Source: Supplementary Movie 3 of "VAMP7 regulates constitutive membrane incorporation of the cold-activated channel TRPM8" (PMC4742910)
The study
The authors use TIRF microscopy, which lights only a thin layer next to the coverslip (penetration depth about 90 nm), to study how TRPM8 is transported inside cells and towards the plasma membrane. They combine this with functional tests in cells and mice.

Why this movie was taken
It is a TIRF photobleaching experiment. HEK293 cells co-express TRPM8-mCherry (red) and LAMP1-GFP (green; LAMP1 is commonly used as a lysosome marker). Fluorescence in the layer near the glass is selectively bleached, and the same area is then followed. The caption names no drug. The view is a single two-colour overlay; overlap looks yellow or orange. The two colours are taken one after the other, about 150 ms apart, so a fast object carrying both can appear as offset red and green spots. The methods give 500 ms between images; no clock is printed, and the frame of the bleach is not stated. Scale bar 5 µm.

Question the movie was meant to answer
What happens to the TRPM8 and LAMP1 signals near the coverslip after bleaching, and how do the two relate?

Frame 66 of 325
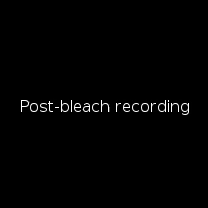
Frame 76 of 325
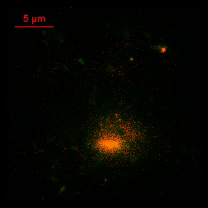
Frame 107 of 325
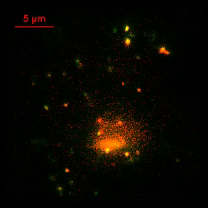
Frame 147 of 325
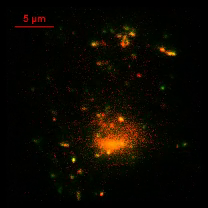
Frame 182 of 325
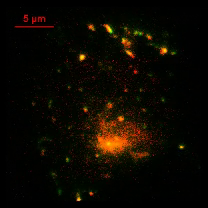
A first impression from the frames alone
Diffuse TRPM8 refills the space between carriers with little matching LAMP1. Seen: after the bleach, fine TRPM8 grain builds up across the carrier-poor region above the reservoir and out toward the edge. My notes put the rise at about three- to four-fold, against less than two-fold for diffuse LAMP1, with a plateau near frame 182. Inference: LAMP1-bearing carriers may deliver channel while most LAMP1 stays on the carrier, as partial fusion or kiss-and-run would allow. TRPM8 in ER or in tiny LAMP1-free vesicles would look similar. mCherry dark-state recovery or deeper light could also raise only one channel. This bears directly on delivery, but the cause is open.

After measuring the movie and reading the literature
Faint TRPM8 haze returns after bleaching; cause untested
In the one bleached LAMP1 cell filmed, a faint background of the cold channel TRPM8 returned between the vesicles with a smaller rise in the lysosome marker, but nothing in the movie shows where that channel came from or whether vesicles released it.

What would settle the cause - a surface tag on TRPM8, a fusion block, a fixed-cell control and raw data - is absent. Delivery by fusion is therefore untested here.

What is seen: in one cell, after the bleach, a dim red haze grows in the carrier-poor area. With carriers masked, red rises 3.7-fold and 3.1-fold in the two far upper zones and 2.3-fold at the left edge; green rises 1.5- to 1.6-fold. Fitted red folds run up to 6.6, showing how weak the baseline is. Off-cell areas hardly change. The visible grain is mostly pixel noise, unlike carriers, so it should not be read as tiny vesicles.

'Little matching LAMP1' holds in part. Green does rise, including where red is dark, beyond codec crosstalk. The fold contrast is inflated because green starts higher and red is clipped in over a third of early pixels. Red also outpaces green beside the reservoir, and carriers redden too, so the asymmetry does not single out a membrane. The final haze is no redder than carriers.

Measurements against this ordinary reading: over 8 px from carriers the added light is about three parts red to one green, twice the carrier ratio. Haze is redder than carriers in the unbleached LAMP1 movie and in the VAMP7 bleach movie. Green lags red in two zones. A control with TRPM8 in both colours shows a 1.17-fold red bias, which explains only a small part. A marker-poor TRPM8 pool may be real.

The diffuse red rise appears in 2 of 2 bleach movies. Unequal folds appear in 1 of 1 with LAMP1 and 0 of 1 with VAMP7.

The best inference is return of unbleached internal TRPM8, since the bleach spares 71% of it by epifluorescence. Dark-state recovery is unlikely: mCherry ground-state recovery is near 1 ms, and a nocodazole cell with clear diffuse red stays black to 300 s, if display scaling is equal. Lateral membrane supply is weakened by that panel and by even recovery across bands, though red was slightly faster at the edge. Partial fusion is plausible from the paper's pHluorin events and from other receptors; my search for local spread found none but had no positive control.

Fig 3a already shows red haze with little green, uncommented, and fine near-membrane TRPM8 is known. Only the one-cell comparison is new.

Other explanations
1. Partial fusion delivering TRPM8 with LAMP1 retained, about 17%. For: red-rich added light far from carriers; VAMP7-pHluorin fusion, transient and sustained, 0.10 per s per cell. Against: ring light fell after carriers vanished (-1.34 +/- 0.21, n 183; persisting +0.53 +/- 0.06, n 6179). That test mixes departure with fusion and has no positive control, so it neither supports nor excludes. No surface label.
2. Lateral diffusion from unbleached plasma membrane, about 17%. For: red slightly faster at the left edge (tau 22 +/- 4 vs 34 +/- 4 frames). Against: equal time constants across bands in Supp Fig 6 (the plotted data are VAMP7-pHluorin, other cells); no visible haze return with nocodazole (one cell shown).
3. mCherry dark-state recovery, about 5%. Against: mCherry ground-state recovery about 1 ms; nocodazole cell stays black to 300 s. Its display scale is unknown and slower dark states are not excluded.
4. Focus, codec or display only, about 6%. Against: small off-cell change, small simulated crosstalk, focus lock. For: clipping exaggerates red folds.

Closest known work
Nearest: PMC4742910 (source, passages and figures opened). Same experiment; reports vesicular recovery and VAMP7 fusion. Left as new: only the measured carrier-free TRPM8 against LAMP1 recovery, in one cell.
PMC2952625 (passages opened): TRPM8-EGFP as small particles of no more than 2 channel complexes in or near the membrane in HEK and F11 cells; same kind of fine pool, no LAMP1 comparison seen.
PMC4217495 (passages opened): receptors partly released by kiss-and-run-like fusion; other cargo.
PMC4169462 (passages opened): photoswitching distorts FRAP; no mCherry result in passages seen.
PMC13034455 (passages opened): mCherry ground-state recovery about 1 ms.
PMC6692471 (abstract opening only): VAMP7 in granule fusion.

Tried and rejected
Strict and loose carrier masks: same direction, ratios vary. Codec simulation: too small to make the green rise. Grain as tiny vesicles: mostly noise, carriers as positive control. Spread after carriers vanish: none seen, no positive control, inconclusive. Carrier time constants: unusable fits, so haze and carrier timing not compared. Absolute pre/post comparison dropped: off-cell level differs between clips (about 0.1 vs 1), so scaling changed. First measurement of other movies gave no output, rerun. Frame interval not fixed; times are in frames.

